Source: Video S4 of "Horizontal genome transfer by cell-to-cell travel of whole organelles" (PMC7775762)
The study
The authors graft two tobacco (Nicotiana tabacum) lines and study the cells and plastids where the tissues join. Nuc-kan:YFP plants carry a nuclear YFP gene (YFP in nucleus and cytosol); Pt-spec:dsRed plants carry a dsRed gene in the plastid genome (dsRed only in plastids).

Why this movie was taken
It is a live confocal recording of callus cells in a graft union, made to follow individual plastids over time. Single panel. In the paper's still images dsRed is shown in green and chlorophyll fluorescence in red, so green with red overlap would look yellow; this colour code probably applies here but is not stated for the movie. What the grey/white signal and the large bright yellow streak at the top represent is not stated, nor is how YFP is displayed. The white arrow was added by the authors and marks a plastid of interest. Whether whole plants or callus pieces were grafted, and the light and sugar conditions, are not stated. Printed clock 0 to 240 s; many frames are repeats. Scale bar 10 µm.

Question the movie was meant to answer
How do individual plastids behave over a few minutes in cells at the graft junction, and where are they relative to the cell borders?

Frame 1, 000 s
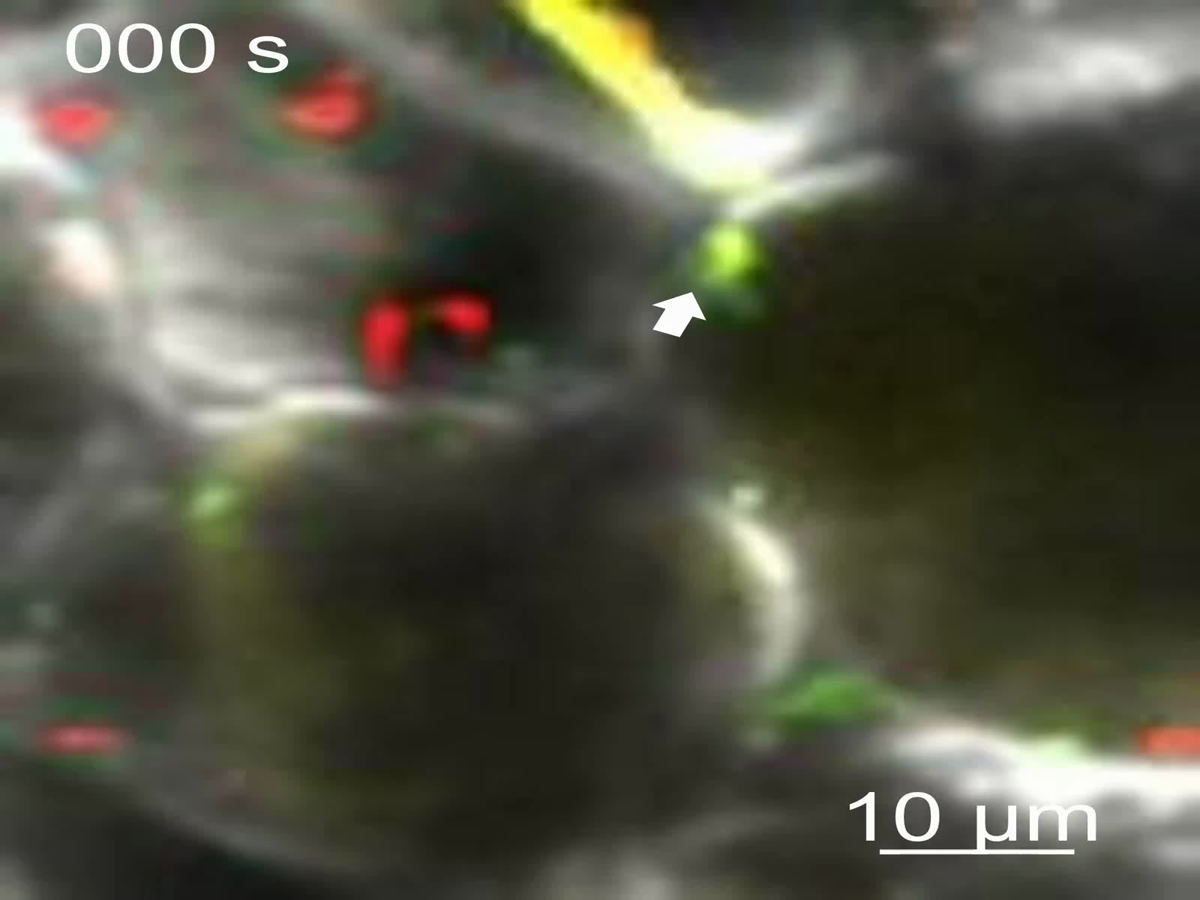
At a graft union, wounded tissues of the two tobacco partners proliferate into callus and join, bringing genetically different cells wall to wall. Each cell is probably mostly vacuole, which would explain the dark interiors and why plastids lie in thin cytoplasm along the edges. Plastids normally move within their own cell, largely along actin, and change shape; the wall confines them, since ordinary plasmodesmata, tens of nanometres wide, are far too narrow for a plastid. Because dsRed is encoded in the plastid genome, it tags organelles of one partner, so the recording can test whether a tagged plastid stays inside its border.

At the start, the arrowed plastid is compact, about 3 µm across, and sits at a corner where several cells meet, apparently on the large cell's side. Its signal suggests strong dsRed with some chlorophyll, if the still-image code applies. Other dsRed-bearing bodies line the large cell and the cell below. The neighbouring upper cell holds plastids showing mainly chlorophyll, two of them joined by a faint bridge or forming one bent organelle, so it probably derives from the nuclear-YFP partner, though YFP cannot be identified here. The border beside the arrowed plastid is poorly resolved, and one frame cannot show movement.

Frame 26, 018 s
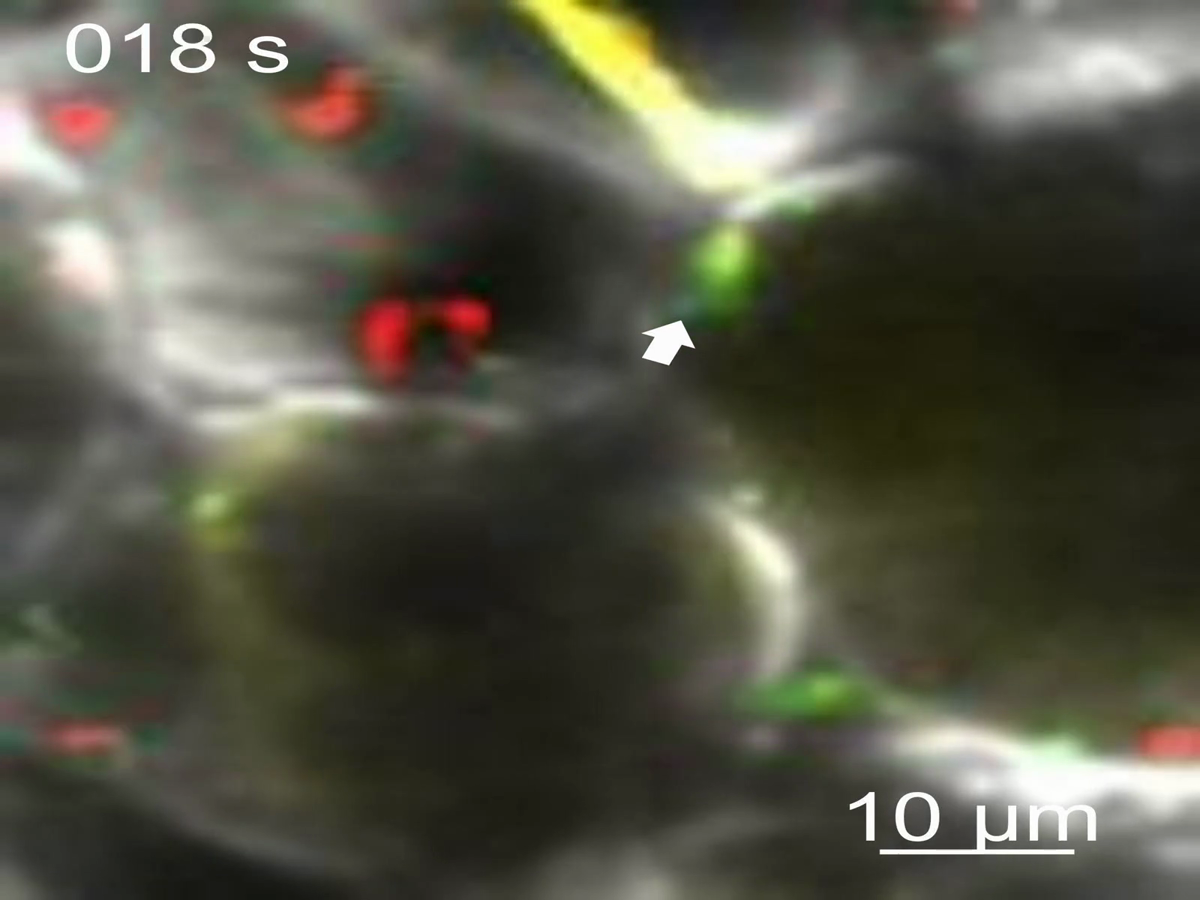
The arrowed plastid is changing shape more than it is travelling. Its brightest part stays lodged near the cell corner, while the dimmer dsRed-bearing part below fills out, so the well-lit body grows from about 3 to nearly 4 µm, peaking at 12 to 15 s. By 18 s a faint tip points toward the border with the upper cell. The lower lobe was already faintly present at the start and the outer limit of the dsRed hardly changes, so stroma is probably being redistributed inside an outline that is already there. The centre has moved only about half a micrometre, far slower than the fast, micrometres-per-second streaming known from other plant cells.

Neighbouring walls and the paired chlorophyll-bearing plastids hold their places, so this is not drift of the whole sample. The plastid is probably being deformed by cytoskeletal pulling or local cytoplasmic flow; in leaf cells of a related tobacco, thin plastid extensions grow along microtubules and use actin as anchor points (PMC5815851). Rotation or a slight shift through the focal plane could also bring more of it into view. Its dsRed stays continuous with the body at the corner, and nothing shows it crossing: the tip is faint and the border there is still poorly resolved.

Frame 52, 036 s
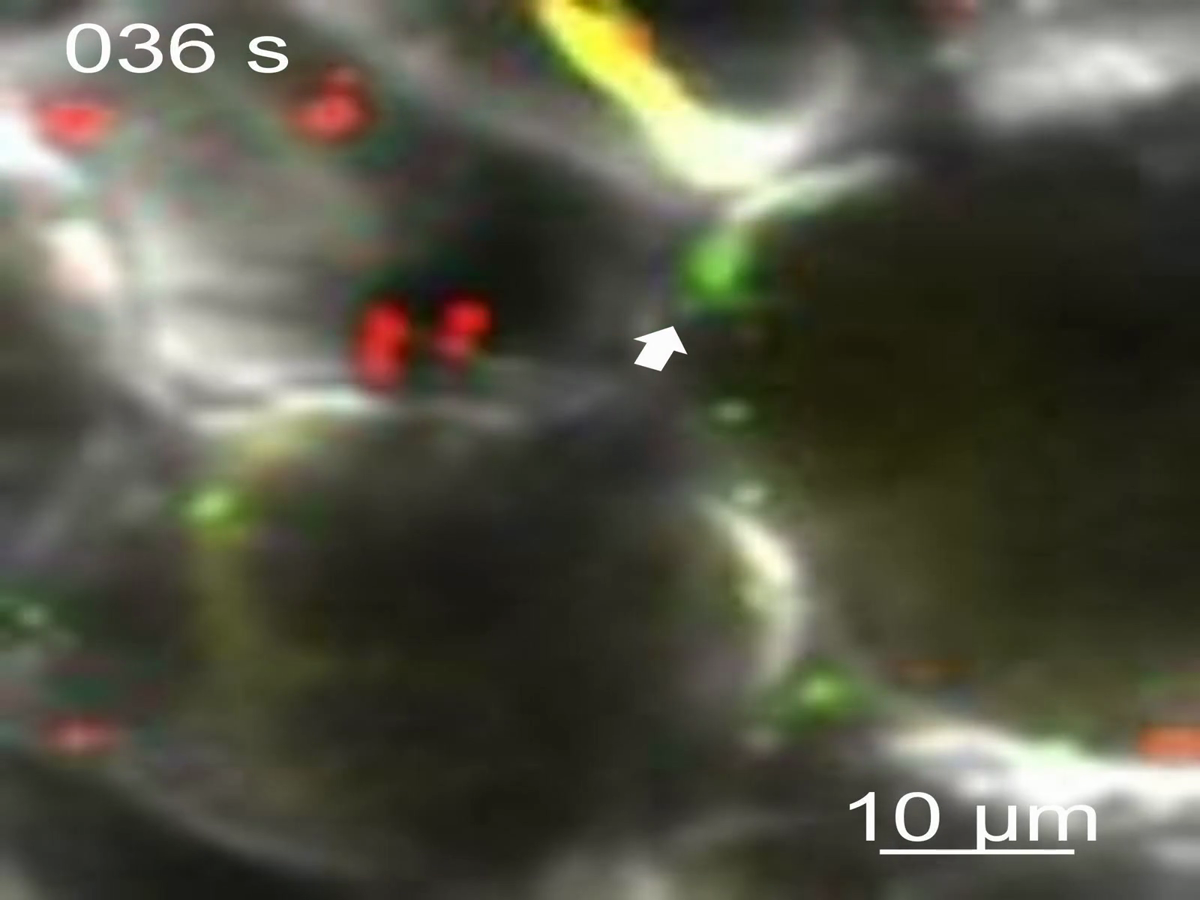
The arrowed plastid stays flexible but nearly anchored: by 36 s the lower lobe, longest at about 24 s, has drawn in, leaving a rounder body about 3.5 µm long, with its dsRed-rich centre up to 1 µm farther from the corner. The lobe grew and shrank within half a minute, so it was probably a reversible deformation by cytoskeletal pulling or local flow, or a turn of the plastid through the focal plane. The dsRed signal still does not clearly pass the border.

About 7 µm along the same edge of the large cell, a small dsRed-bearing body emerges, faint from about 27 s and clear at 36 s, when it lies almost 1 µm nearer the arrowed plastid. It could be a small plastid moving along the edge or into focus, the cross-section of a thin extension, or a fragment; no connecting strand or departure from the arrowed plastid is visible.

In the upper cell, the bridge between the chlorophyll-bearing lobes persists until 33 s, then disappears at 36 s. Bending or tilting out of focus is as plausible as separation, and one time point cannot establish division.

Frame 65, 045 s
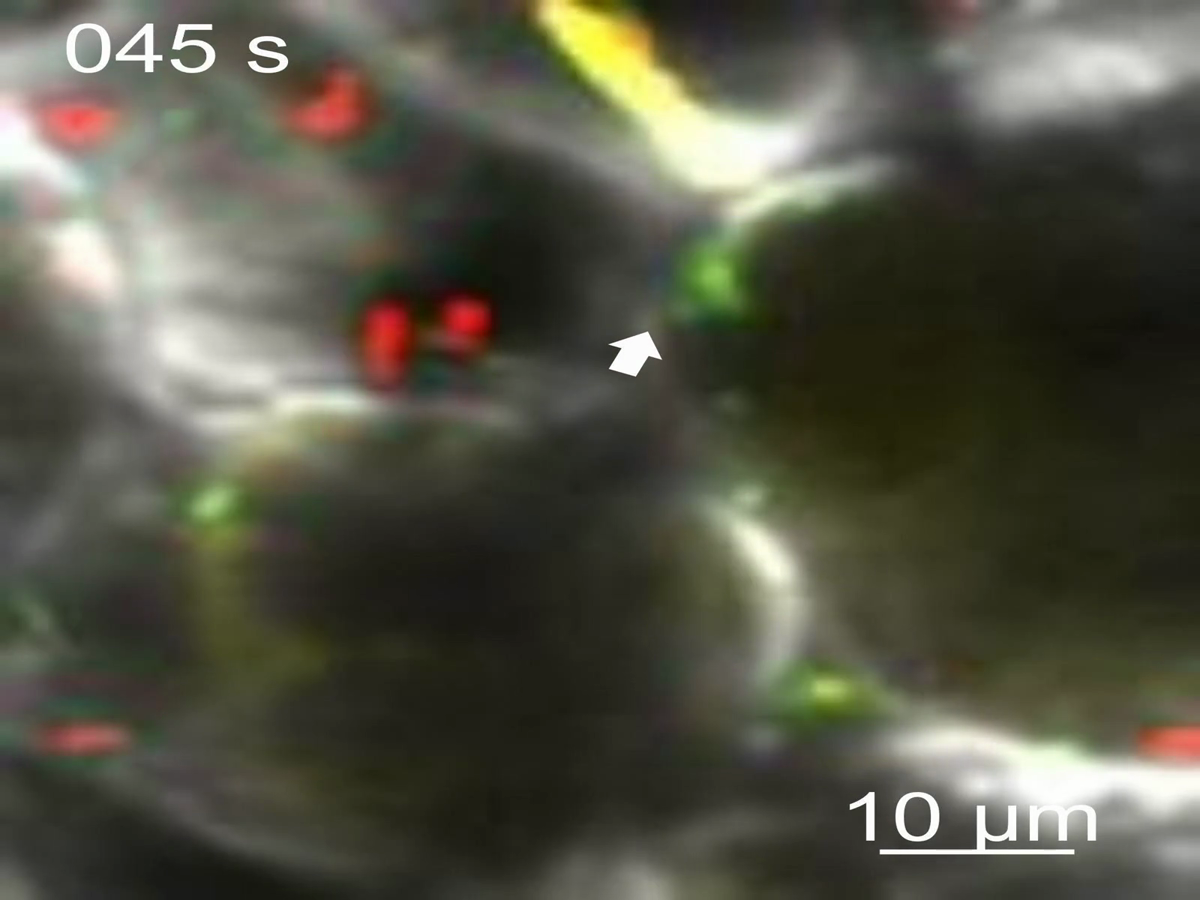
The arrowed plastid is reshaping again, this time toward the border with the upper cell. Between 36 and 45 s its dsRed-bearing body turns from an upright oval into a broader, angular form. A dim lower corner extends about 1 µm toward that border, while the brightest part shifts only about half a micrometre. This looks like a local protrusion from an anchored plastid, probably drawn by actin-myosin or pushed by cytoplasmic flow, though rotation would look similar. The dim edge reaches the poorly resolved border, so contact is possible, but passage through the wall is not shown.

The small dsRed-bearing body farther along the large cell's edge fades almost completely by 45 s. Its brief appearance fits something crossing the focal plane better than a fragment settling there.

In the upper cell, a faint link between the two chlorophyll-bearing lobes is visible again, so its loss at 36 s was probably a focus or tilt effect and not division.

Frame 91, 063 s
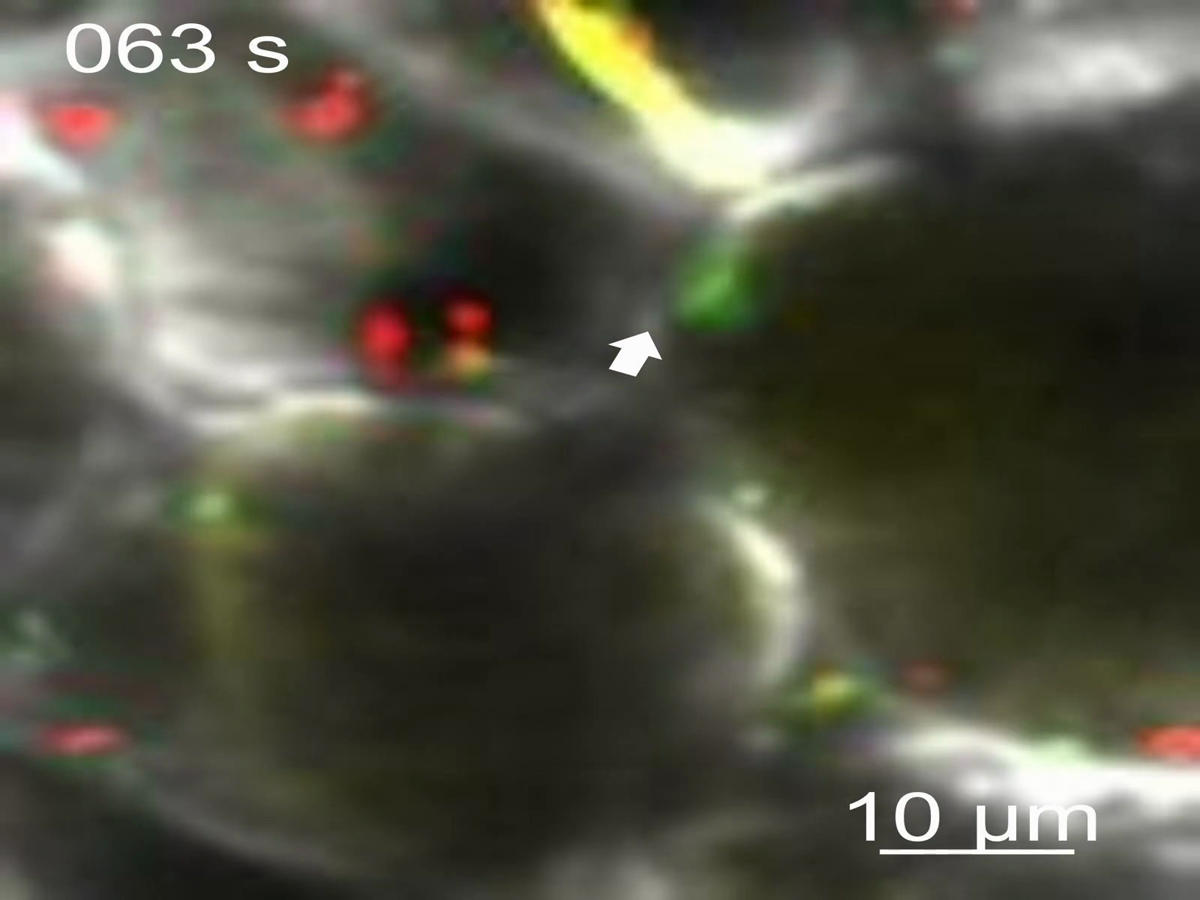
The arrowed plastid keeps changing shape without leaving its place beside the border. Its angular lower corner persists until about 60 s, then by 63 s the dsRed-bearing body is a slanted oval 4 to 5 µm long, dimmer and more even. Its centre has moved about half a micrometre at most, so tilting or local pulling explains this better than travel, and no dsRed passes into the upper cell here.

The clearer event is in the upper cell. The faint link between the chlorophyll-bearing lobes shifts toward the right-hand lobe, and from 57 s a body with mixed signal builds up below that lobe, remaining to 63 s, roughly 2 µm from where the link lay. So the "bridge" noted earlier may be a separate small plastid or a mobile extension rather than a stable connection. Its mixed signal and dsRed-like fringe suggest dsRed overlapping chlorophyll, possibly in a cell assigned to the other partner. Overlap in depth with the cell below remains possible, and its origin was not seen.

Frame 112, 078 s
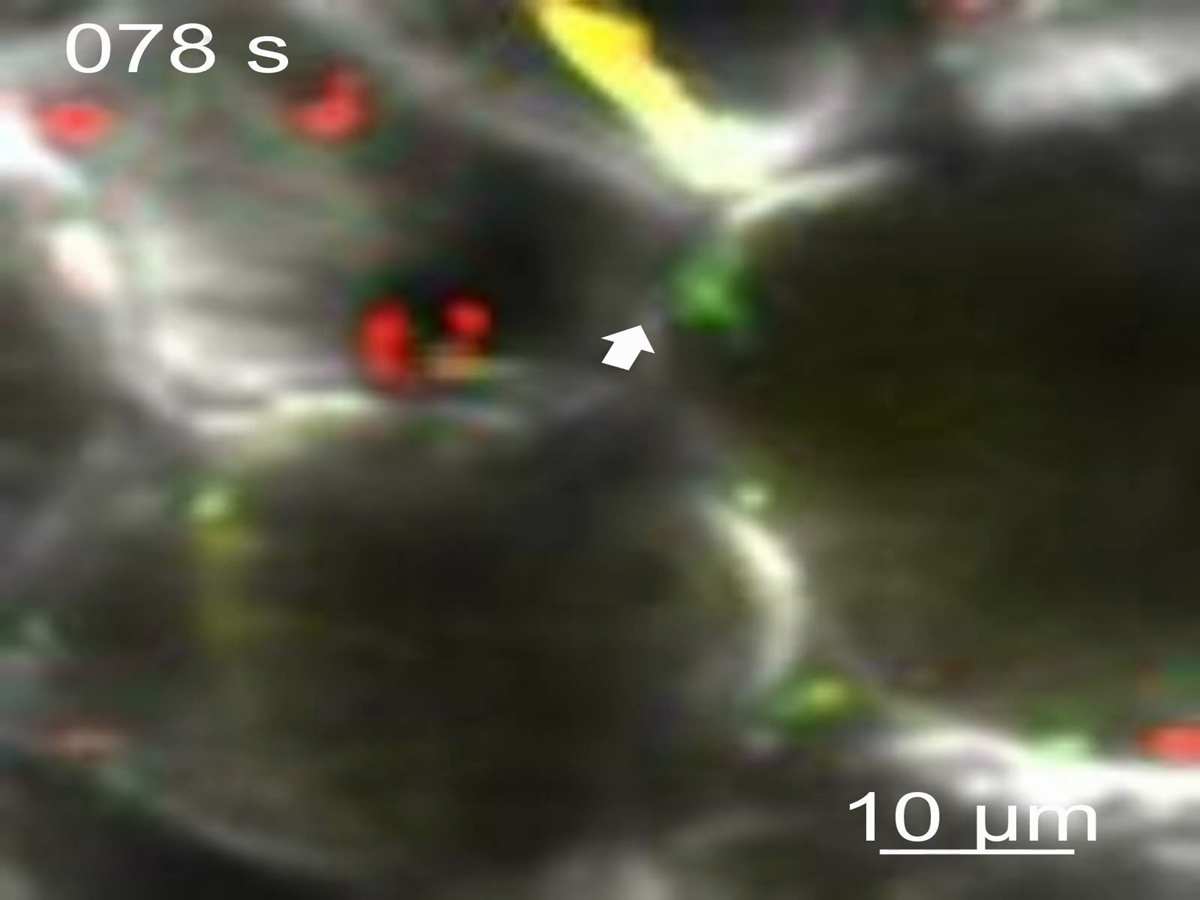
The arrowed plastid remains anchored in the large cell's edge cytoplasm while its body keeps deforming. Its dsRed changes from an even, slanted oval to a more angular body with a brighter centre and short dim corners by 75 to 78 s. The centre shifts by only about half a micrometre, and no dsRed clearly passes the border, so local pulling or turning still explains this better than travel.

In the upper cell, the mixed-signal body below the right-hand chlorophyll-bearing lobe dims at 66 s, then flattens and stretches along the lower edge. By 78 s it spans most of the gap between the bases of the two lobes, its centre about 1 µm nearer the left one. This strengthens the idea of a small, mobile plastid or plastid extension, though contact is not proof of fusion.

At the lower junction, a dsRed-bearing plastid loses about half of its chlorophyll signal relative to dsRed at 66 to 69 s and regains it at 72 s. Chlorophyll is unlikely to be lost and remade that fast, so its thylakoid-rich part probably rolled out of focus and back.

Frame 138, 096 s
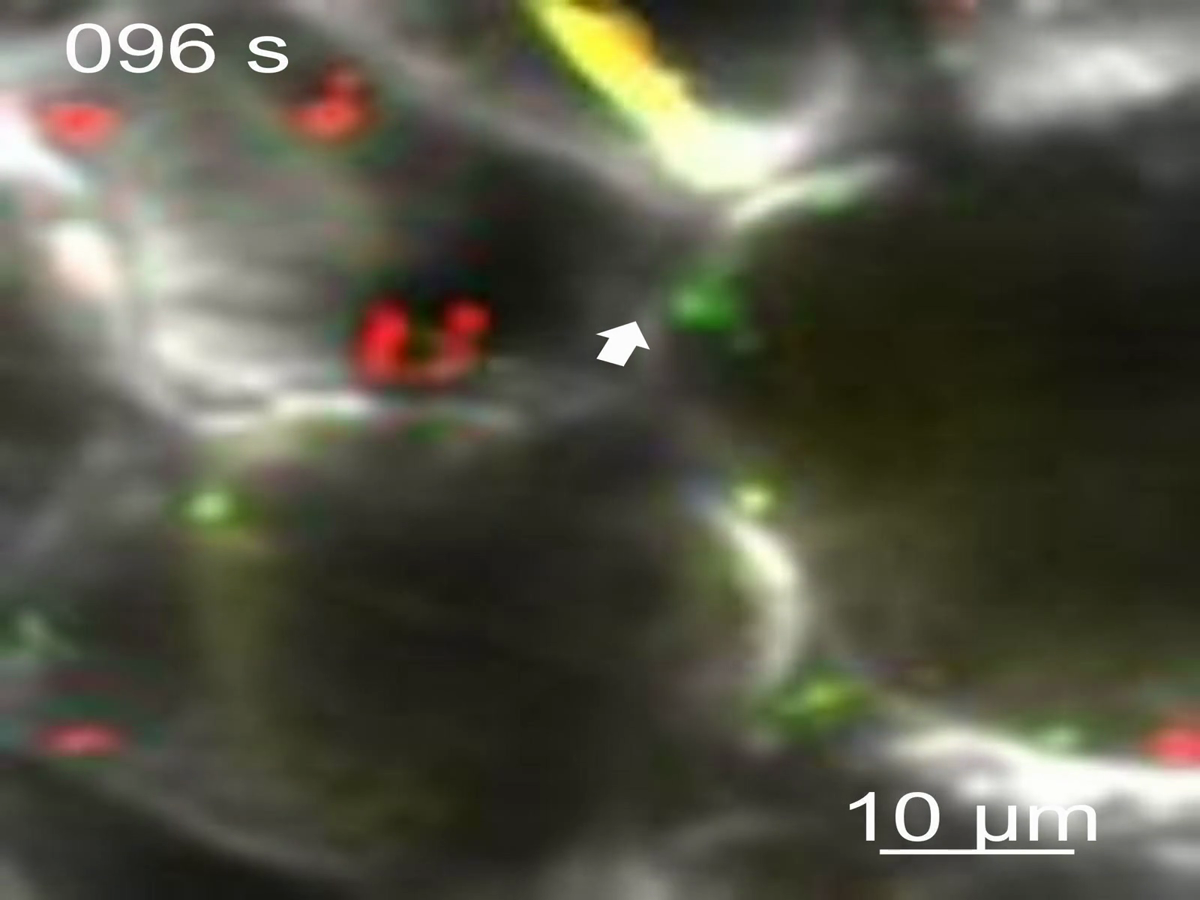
The arrowed plastid first stretches and then rounds up, still held beside the border. From 84 to 90 s its dsRed forms a dimmer body reaching toward the cell corner. By 93 s that upper part is gone, leaving a compact body about 3 to 3.5 µm across. The change within one 3 s step fits recoil after a local pull is released, or the upper part tilting out of focus. By 96 s the brightest dsRed lies about 1 µm nearer the upper cell, but the whole body has shifted by little more than half a micrometre and does not visibly cross. A faint speck on its large-cell side, from 93 s, could be a thin extension or a separate body.

In the upper cell, chlorophyll now links the two lobes at their bases in a U, while the dsRed-like part of the mixed signal weakens. This revives the possibility of one bent chloroplast and makes my earlier suggestion of a separate dsRed-bearing plastid less secure. Overlapping organelles could look the same, so fusion cannot be inferred.

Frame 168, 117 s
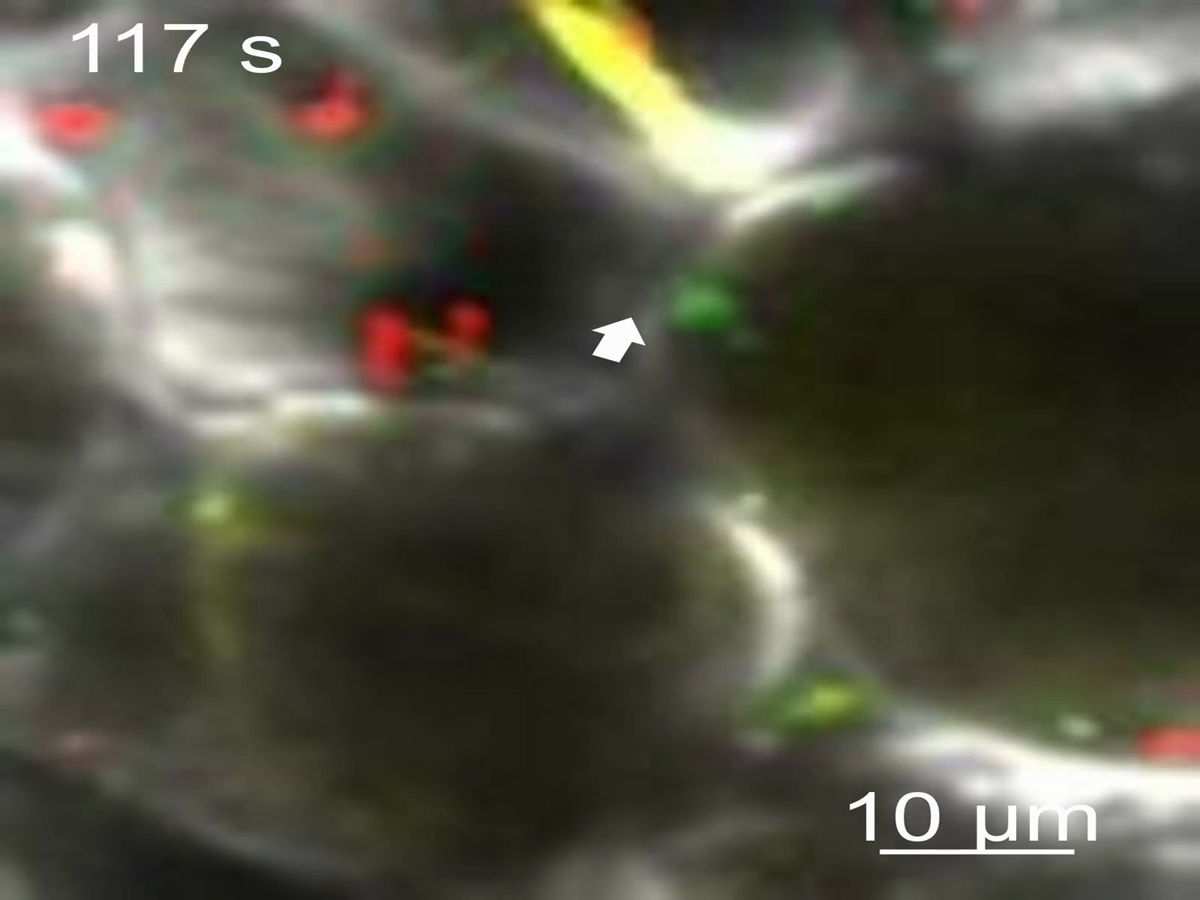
The arrowed plastid has settled into a quieter phase at the large cell's edge, but its small steps have added up. Its dsRed-bearing body now lies about 3 µm from where it began at the corner, having crept along and toward the border with the upper cell over nearly two minutes. That average of under 0.03 µm per second is closer to slow pulling or local flow than to streaming. Within this interval the body broadens slightly toward the border at 102 to 105 s, then draws in, and by 117 s it is compact, about 3.5 µm across, with net movement under half a micrometre. Its dsRed has also dimmed to roughly half, while other tagged bodies lost only a little, so bleaching alone does not explain it; part of the plastid has probably left the focal plane. No dsRed appears in the upper cell. The faint speck on its large-cell side is still there, with no visible strand joining it to the plastid.

In the upper cell, the U-shaped link is gone by 99 s, when a faint link lies higher between the lobes. A mixed-signal patch then sits under the right-hand lobe, and at 117 s a thin, slanted link spans the gap. Such rapid rearrangement weakens my suggestion of one bent chloroplast and favours a small mobile plastid or flexible extension beside two steadier lobes. Whether it carries dsRed remains unclear.

